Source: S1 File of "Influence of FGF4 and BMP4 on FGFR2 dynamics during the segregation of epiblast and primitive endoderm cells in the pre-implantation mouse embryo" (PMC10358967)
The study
The authors made a knock-in reporter mouse line, FGFR2-eGFP, and use live imaging, immunostaining and drug or growth factor treatments to follow the FGF receptor FGFR2 in pre-implantation embryos.

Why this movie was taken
It is part of the basic description of the reporter, and is the earliest of three time-lapse windows. Live FGFR2-eGFP mouse embryos, with no treatment mentioned, are filmed from embryonic day 1.5 (nominally the 2-cell stage) to E2.5. P2A-eGFP with a nuclear localisation signal was inserted downstream of the endogenous Fgfr2 gene, so green reports Fgfr2 expression and is designed to go to the nucleus; it does not show where the receptor itself sits. Green is overlaid on a grey transmitted-light image. Several embryos share one field, in KSOM medium at 37°C and 5% CO2; pulled glass tips were used to hold embryos in place. Spinning disk confocal, z step 1 µm; whether frames are single planes or projections is not stated. The printed clock runs from 0 to 27 h over 28 frames, about 1 h apart. No scale bar.

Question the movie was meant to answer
Is the FGFR2 reporter detectable during this period, and if so, at what stage and in which parts of the embryos?

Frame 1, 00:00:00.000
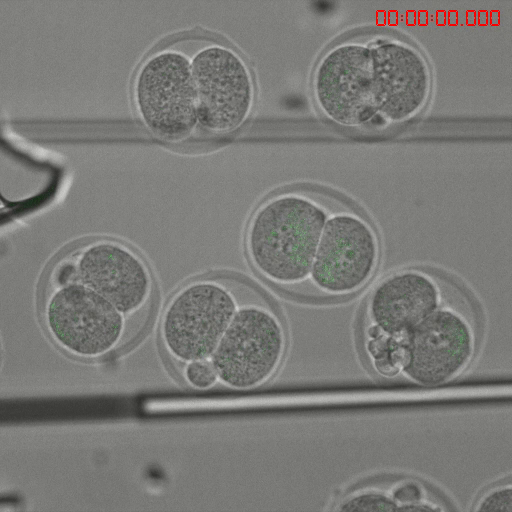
Each embryo is a pair of large blastomeres sealed inside a zona pellucida, the glycoprotein shell that holds the cells together and seems to leave a fluid-filled space around them. All six embryos fully in view are at the 2-cell stage, and most carry a small polar body, or its fragments, wedged beside the cleavage plane; one has a cluster of fragments there. In mouse, these cells cleave without growing, and the major wave of genome activation occurs at this stage, as maternal transcripts are cleared and embryonic ones take over. FGFR2 matters later, when FGF4 from epiblast-biased cells helps drive their neighbours toward primitive endoderm. The experiment asks whether the Fgfr2 locus is already active days before that choice.

The reporter gives no convincing sign of it yet. Active transcription and translation should fill both nuclei with eGFP, but the signal is sparse specks scattered through the cytoplasm or along the cell edge, strongest in the central embryo and almost absent from the one at upper left. The specks lie in the embryos and not in the clear medium between them, so random detector noise is an unlikely source. Autofluorescence fits better, for instance from mitochondrial flavins, which give bright cytoplasmic domains in unlabelled mouse embryos under 488 nm light (PMC10739996), or from lysosomes. Very weak, poorly localised eGFP cannot be excluded. The smooth, rounded blastomeres look like intact interphase cells, with no cleavage under way.

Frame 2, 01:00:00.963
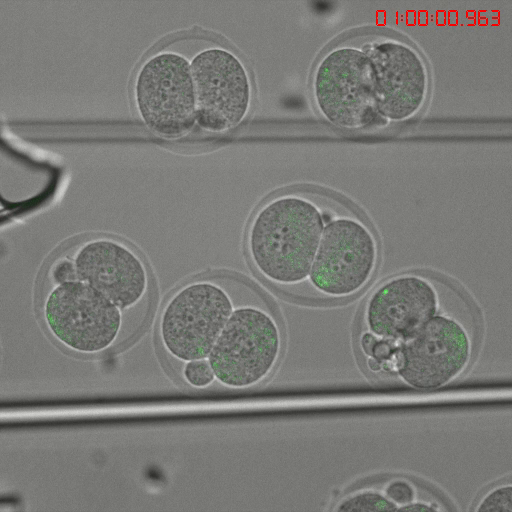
All six embryos spend this hour in 2-cell interphase: no blastomere has rounded up for mitosis or begun a furrow. Nuclei are easier to pick out in several cells, such as both blastomeres of the embryo with the fragment cluster, where dark round bodies, probably nucleoli or their precursors, sit inside a paler area. A small shift in focus could explain this.

The speckled signal is stronger in every embryo but still does not fill these nuclei. It keeps to the same cytoplasmic territories as before, including the outer edge of the lower cell in the leftmost embryo and the outer flank of one cell beside the fragments. Clustered autofluorescent organelles, such as lysosomes or mitochondria, fit this persistence better than a nuclear-targeted eGFP, so Fgfr2 activation is still not shown. One hourly step cannot separate a real rise from focus or drift.

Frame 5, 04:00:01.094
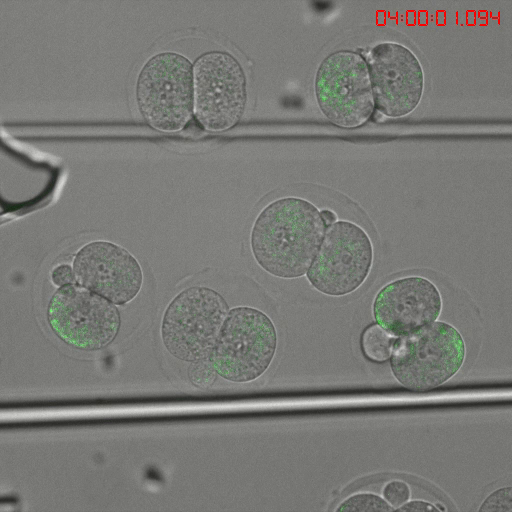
The blastomeres stay in 2-cell interphase for three more hours: none rounds up or furrows, and nuclei with dark nucleolar bodies remain visible in several cells. This long pause fits the extended G2 known in mouse 2-cell embryos, when genome activation takes place.

The cytoplasmic signal climbs stepwise in several embryos, notably along the outer flanks of both cells beside the fragments and in the lower cell of the leftmost embryo, while some sister cells stay dim. Focus has drifted, but the gradual rise suggests more than a single focus jump. In the central embryo, the patch by the cleavage plane lasts to 3 h, then largely disperses, as if its source were mobile or had left the focal plane. Nuclei still do not fill, so redistributing or accumulating autofluorescent organelles remain likelier than Fgfr2-driven eGFP.

The fragment cluster gives way to one large, smooth sphere, already swelling at 3 h. A dying fragment probably took up water as its membrane failed, though fusion of fragments is possible; the neighbouring blastomeres look intact.

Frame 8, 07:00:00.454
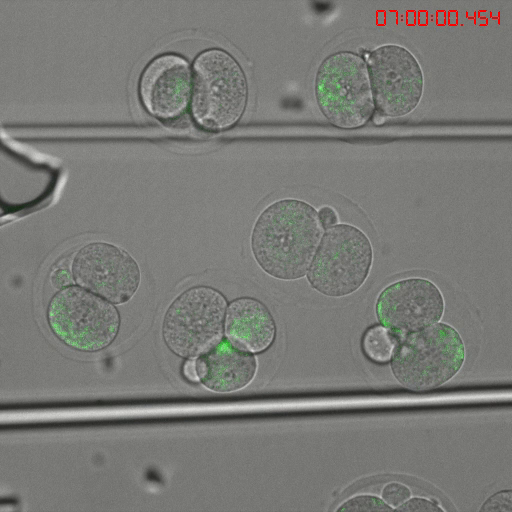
The second cleavage has begun, and sister blastomeres enter it out of step. In the embryo below the central one, the right-hand blastomere is rounder at 6 h with no distinct nucleus, consistent with nuclear envelope breakdown. By 7 h it is two smaller daughters, the lower with a re-formed nucleus, while its sister is undivided: a transient 3-cell stage, normal in mouse. The upper-left embryo probably also divided one cell by 6 h, its daughters overlapping in depth. The other four embryos fully in view remain at two cells.

The signal moves with division. It gathers in the mitotic cell's interior, then concentrates where the new daughters meet; a similar bright patch in the upper-left embryo at 6 h fades by 7 h. Furrowing probably packs autofluorescent organelles there, though overlapping cytoplasm could contribute. The re-formed nucleus stays unfilled, and specks also mark the leftmost embryo's polar body, an unlikely site of Fgfr2 transcription, so reporter activation remains unshown.

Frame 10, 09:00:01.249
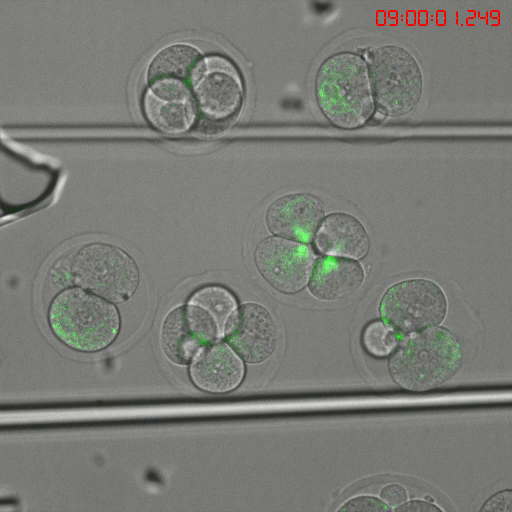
Three embryos complete the second cleavage. In the central embryo both blastomeres lose their distinct nuclei by 8 h and become four cells by 9 h, nearly in step. In the embryo below it, the lagging sister divides between 8 and 9 h, after at least an hour at three cells, and its four cells now stack in depth. The upper-left embryo also reaches four cells, while the other three fully in view stay in 2-cell interphase.

In the central embryo the signal collects in the interior of both mitotic cells, ringing a clearer zone in one that may hold the spindle. It then concentrates beside the new cleavage planes, and more than doubles in the imaged plane as it does so. Moving organelles explain this better than new eGFP, and a re-formed nucleus in the upper daughter remains unfilled. Which organelle is open: mouse mitochondria gather around the spindle at first cleavage, but in other work no such gathering was seen at the 2- or 4-cell stage (PMC12339001), so lysosomes or another class may be moving here.

However, a patch also brightens at the contact in the undivided embryo with the swollen sphere, so furrowing cannot explain every patch.

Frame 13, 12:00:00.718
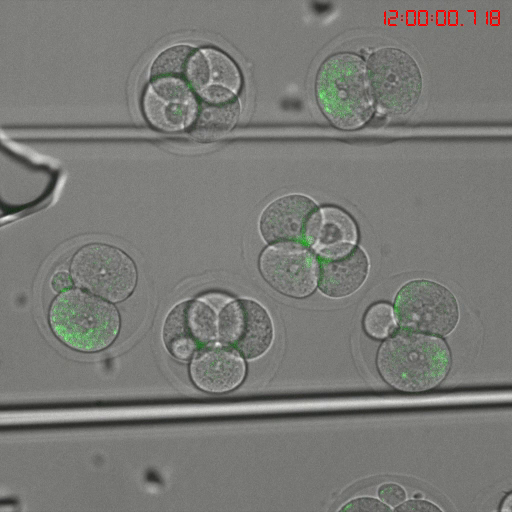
The central embryo's new blastomeres settle into 4-cell interphase and repack. One right-hand daughter slides over its neighbours by 10 h and keeps overlapping them, turning a nearly flat cluster into a more three-dimensional one. Adhesion and confinement by the zona probably drive this; many mouse 4-cell embryos become tetrahedral. Nuclei with nucleolar bodies are visible in several daughters, but none fills with eGFP.

The bright post-division patches in this embryo spread into the cytoplasm by 10 h, and the embryo's total signal falls by about 60% between 9 and 12 h. Remnants seem to line the contacts, but the overlay shows weak signal best over dark cell outlines, so they need not mark the membranes. Organelles packed near the cleavage planes probably dispersed as the spindle remnants came apart, although cell tilt could also take them out of focus. This decline argues further against accumulating eGFP, a long-lived protein that should build up in nuclei.

The other two 4-cell embryos change little. The three remaining 2-cell embryos still show interphase nuclei and no furrow; whether they are slow or arrested is not yet clear.

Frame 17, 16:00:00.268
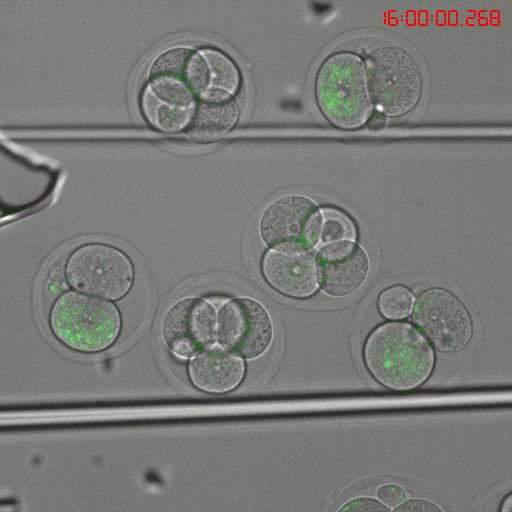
In the embryo with the swollen sphere, the lower blastomere is entering mitosis, so this embryo was slow rather than permanently arrested. Its nucleus and nucleolar body are still distinct at 15 h; by 16 h they are gone and the cell is rounder, consistent with nuclear envelope breakdown. Its sister keeps an interphase nucleus, another out-of-step pair. The cells and sphere have also been turning within the zona.

The mitotic cell's signal leaves the outer flank and gathers where the nucleus was, repeating the earlier pattern. Nuclear eGFP released at envelope breakdown should instead spread out, and this nucleus was unfilled beforehand, so organelles probably gathering around the spindle fit better. In the upper-right embryo, the signal-rich cell also draws its patch inward around an unfilled nucleus, perhaps preparing for division.

The leftmost embryo's polar body goes in and out of focus and still carries the specks it has shown since about 5 h, so its changing outline is no evidence of degeneration. The three 4-cell embryos stay in interphase, with only faint signal, seen mostly over the dark outlines of their contacts.

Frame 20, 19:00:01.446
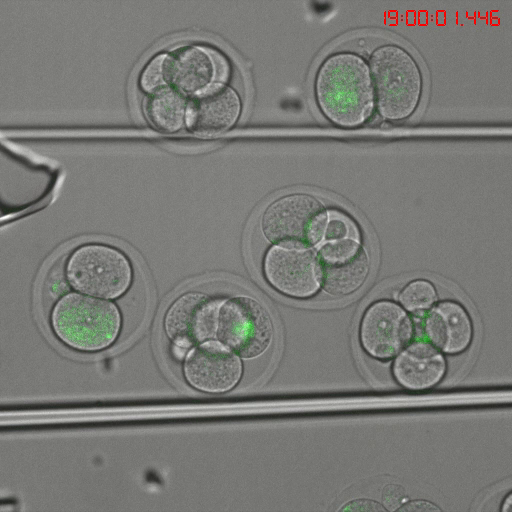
The slow embryo with the swollen sphere completes its second cleavage, again out of step. Its mitotic blastomere is two daughters by 17 h, and its sister divides between 18 and 19 h, so this embryo spends over an hour at three cells before apparently reaching four, one lying deeper. The signal again concentrates where the first two daughters meet. In one daughter it rings a re-formed nucleus that stays unfilled through 18 h, allowing time for import, so perinuclear organelles still fit better than nuclear eGFP.

In the upper-right embryo, the signal-rich cell's nucleus is lost from view by 19 h as its patch gathers centrally, probably early mitosis. The leftmost embryo remains in 2-cell interphase.

Third cleavage is starting in the faster embryos. The upper-left one rearranges abruptly by 18 h and may now have five cells, though overlap prevents a firm count. The central embryo's two left-hand cells, and the lowest cell of the embryo below it, still show nuclei or nucleolar bodies at 18 h but not at 19 h, consistent with mitotic entry. In the embryo below the central one, a bright patch also grows where cells overlap from 18 h, possibly organelles gathering before division.

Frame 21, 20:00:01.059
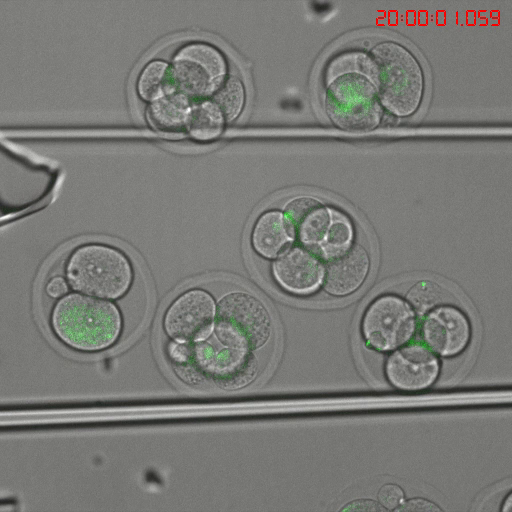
Third cleavage is spreading, again cell by cell. The central embryo's large upper blastomere has become two smaller daughters; its lower-left neighbour is also smaller and has probably divided, giving at least five cells. The upper-left embryo now clearly has more than four. In the embryo below the central one, the lowest blastomere has given way to two smaller cells, and the overlapping pair has repacked and probably divided too. In the upper-right embryo, the signal-rich cell completes second cleavage as expected. Its sister is intact, so this embryo is briefly at three cells, with most signal in the lower daughter or where the two overlap.

In the embryo below the central one, the bright patch gives way to two compact, paired patches, much smaller together than the patch they replace. They could be re-forming daughter nuclei importing eGFP, the most nucleus-like signal so far, or organelles partitioned at division, which the preceding patch favours. Nuclei elsewhere remain unfilled, so Fgfr2 activation is possible here but not established.

The leftmost embryo stays at two cells.

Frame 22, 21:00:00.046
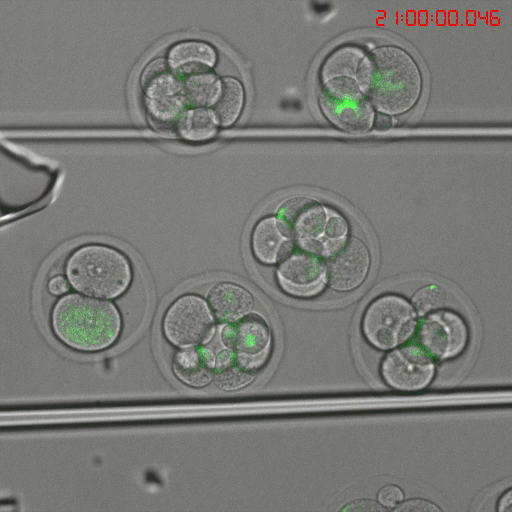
Third cleavage advances in two embryos while the slow upper-right embryo prepares to finish its second. In the embryo below the central one, the large upper-right blastomere has probably been replaced by smaller daughters. The upper-left cell of that embryo has lost its distinct nucleus, consistent with mitotic entry. The upper-left embryo now holds about seven or eight smaller cells, though overlap prevents a firm count.

In the upper-right embryo, the undivided sister becomes rounder and loses its visible nucleus as its signal draws into a central band, probably organelles around a spindle. In the already divided half, the diffuse signal condenses into a bright arc capping a clear, probably nuclear, zone. That is perinuclear rather than nuclear.

Below centre, the paired patches seen at 20 h have probably moved apart and now lie toward the edges of two small overlapping cells, off their middles, which fits organelles carried away from a division plane better than filled nuclei. A brighter compact spot has appeared inside a third overlapping cell on the right; with no clear counterpart an hour earlier, it cannot be assigned to the pair. The leftmost embryo remains at two cells.

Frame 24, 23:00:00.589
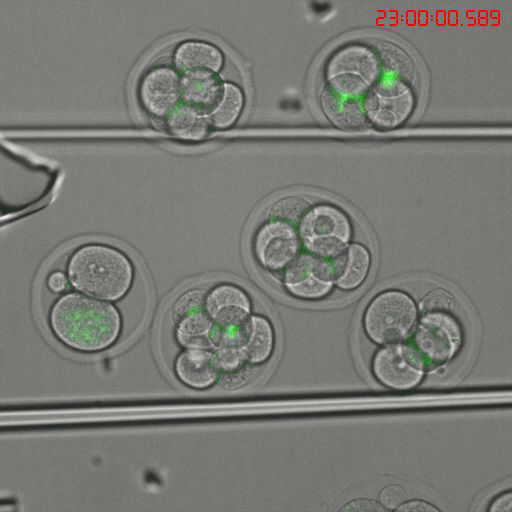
Third cleavage is nearly done in the two central embryos. The one below centre replaces its large upper-left blastomere with smaller daughters by 22 h, as its lost nucleus foretold. The central embryo's right-hand cell, also without a distinct nucleus, divides between 22 and 23 h. Each now has roughly eight cells, although overlap hides some. Cells remain rounded with deep clefts, so they have not compacted, the E-cadherin-dependent flattening usual in 8-cell mouse embryos.

The upper-right embryo completes second cleavage by 22 h. Its organelle band becomes a patch between the new daughters, tightening by 23 h. In its other half, signal encircles and then brackets a clear, probably nuclear, zone: strong perinuclear signal without nuclear filling still argues against eGFP.

The compact spot below centre persists, but does not clearly outline a nucleus. The leftmost embryo, still at two cells, is increasingly likely arrested; its upper cell keeps an interphase nucleus.

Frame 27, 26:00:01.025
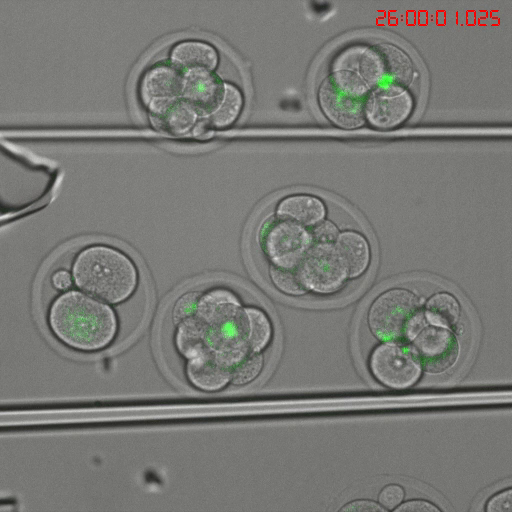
The more advanced embryos pause in division and repack, and one cell now gives the best candidate yet for nuclear reporter. In the embryo below the central one, the compact spot rounds up and enlarges between 23 and 24 h, then grows a little more by 26 h, to about a third of a blastomere's width, near the middle of an overlapping cell. This growth would fit eGFP imported into a nucleus after Fgfr2 activation. A tight organelle cluster or overlying debris remains possible, because no nuclear outline is resolved. A smaller spot in the middle of one upper-left blastomere, faint at 23 h, brightens in place through 26 h in the same way, and a fainter one appears in the central embryo, but most nuclei stay unfilled. This tempers my earlier leaning toward organelles for every patch.

The central embryo shifts mainly between 23 and 24 h, bringing other cells to the front. Its outer cells stay rounded, without full compaction. The upper-right embryo remains at four cells, its signal still at a contact and around a clear zone. The embryo with the swollen sphere also turns, and signal beside and around an unfilled zone in one of its cells strengthens.

In the leftmost embryo, the lower cell's signal shrinks toward the centre mainly because it is fading, to about half its 23 h level, so it gives no sign of mitosis; a change of focal plane could contribute.

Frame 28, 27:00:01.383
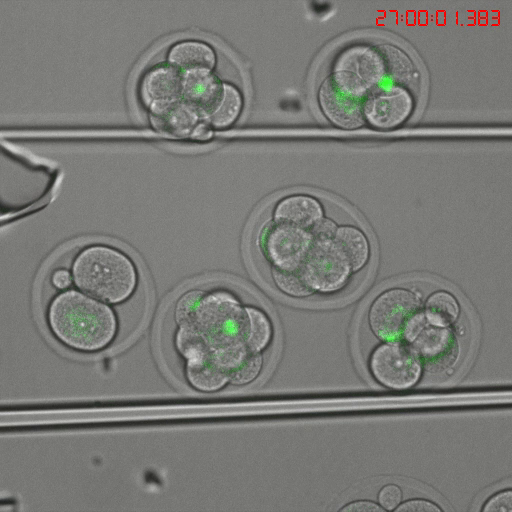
No blastomere divides in this final hour, and the six embryos fully in view end at very different stages, from two cells to roughly eight, with the advanced ones still uncompacted. In the leftmost embryo, the lower cell's central signal goes on fading while a nucleolar body is still visible and the cell does not round up, so it looks like interphase.

The compact spot below centre persists but stops enlarging, while the smaller spot in the upper-left embryo goes on growing and brightening in the middle of its cell. In the upper-right embryo, the patch at the cell contact has become a similar smooth, round spot with no nucleus visible around it. That one condensed by shrinking from a larger patch left at division, whereas the other two grew. Compactness alone therefore cannot identify eGFP in a nucleus, but the growing spots remain candidates. In the embryo with the swollen sphere, signal still surrounds an unfilled, probably nuclear zone.

Through 27 h, widespread nuclear reporter is not evident. Fgfr2 is probably silent or below detection in most cells, with mobile autofluorescent organelles explaining most signal; weak or isolated activation at about eight cells remains possible without a reporter-negative control.

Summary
Mouse blastomeres cleave without growing, so each division partitions existing cytoplasm into smaller cells inside the zona. All six embryos fully in view start at two cells and differ widely in tempo. Three complete second cleavage between about 6 and 9 h, often with sisters dividing out of step. They repack into three-dimensional clusters, begin third cleavage at about 18–20 h, and reach roughly eight uncompacted cells by about 23 h. The embryo with the swollen sphere reaches about four cells at 17–19 h, the upper-right embryo at 20–22 h, and the leftmost stays at two through 27 h.

The signal lies mostly in cytoplasm. It gathers inside mitotic cells, concentrates where daughters meet, then often disperses or surrounds unfilled nuclei, behaviour more like mobile autofluorescent organelles than nuclear-targeted eGFP. A few compact spots form late. Whatever their source, widespread nuclear Fgfr2 reporter does not appear before the embryos reach about eight cells.

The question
The movie answers this partly. Signal is detectable, but I cannot securely call most of it Fgfr2 reporter. It is sparse at 0 h, patchy and cytoplasmic at 7 and 16 h, and arcs around a probable nucleus at 21 h, while recognisable nuclei stay unfilled. Unlabelled mouse embryos show cytoplasmic flavin fluorescence under 488 nm light (PMC10739996). The best candidates for nuclear eGFP are late spots in the middle of cells in two embryos of about eight cells: one below centre, traceable from about 21–22 h and growing mainly to 24 h, and one at upper left, growing from about 22 to 27 h. A similar spot at a contact in the upper-right four-cell embryo condensed from a larger patch, so shape alone is not proof.

The companion recordings show what clear reporter looks like. From E2.5, embryos of about eight cells begin with no visible signal, faint spots appear after about 6–10 h, and compact spots become common from about 16–19 h; from E3.5, smooth ovals appear in many cells, as expected of nuclei. Exposure and display may differ, but this fits onset around or after the 8-cell stage and not at two or four cells. Reporter-negative littermates and a nuclear marker are needed.

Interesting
1. Sister blastomeres differ in signal. The leftmost embryo's lower cell stays several times brighter than its sister for nearly the whole movie, although it fades after about 20 h; one upper-right blastomere likewise outshines its sister until it divides. Unequal organelle inheritance, depth in the focal plane or cell stress could explain this. I am confident of the difference, not the cause; mitochondrial and lysosomal dyes with spectral imaging in wild-type embryos would test it.

2. The signal moves with the cell cycle, gathering in mitosis and then at new contacts (7 and 16 h). This may help share organelles between daughters. The pattern is fairly secure because it recurs across embryos, though overlap and focus contribute, and the overlay exaggerates weak signal along dark cell outlines. Mitochondria are not the obvious source, since elsewhere they gathered at the spindle in the zygote but not at the 2- or 4-cell stage (PMC12339001). Organelle dyes with a chromatin marker, followed by microtubule disruption, would test the mechanism.

3. Tempo varies greatly: one embryo remains at two cells while others reach about eight. The spread is certain; arrest is only probable. Culture, light damage, genotype or intrinsic quality could be responsible. Unimaged controls, genotyping, and EU labelling for genome activation would help separate these.

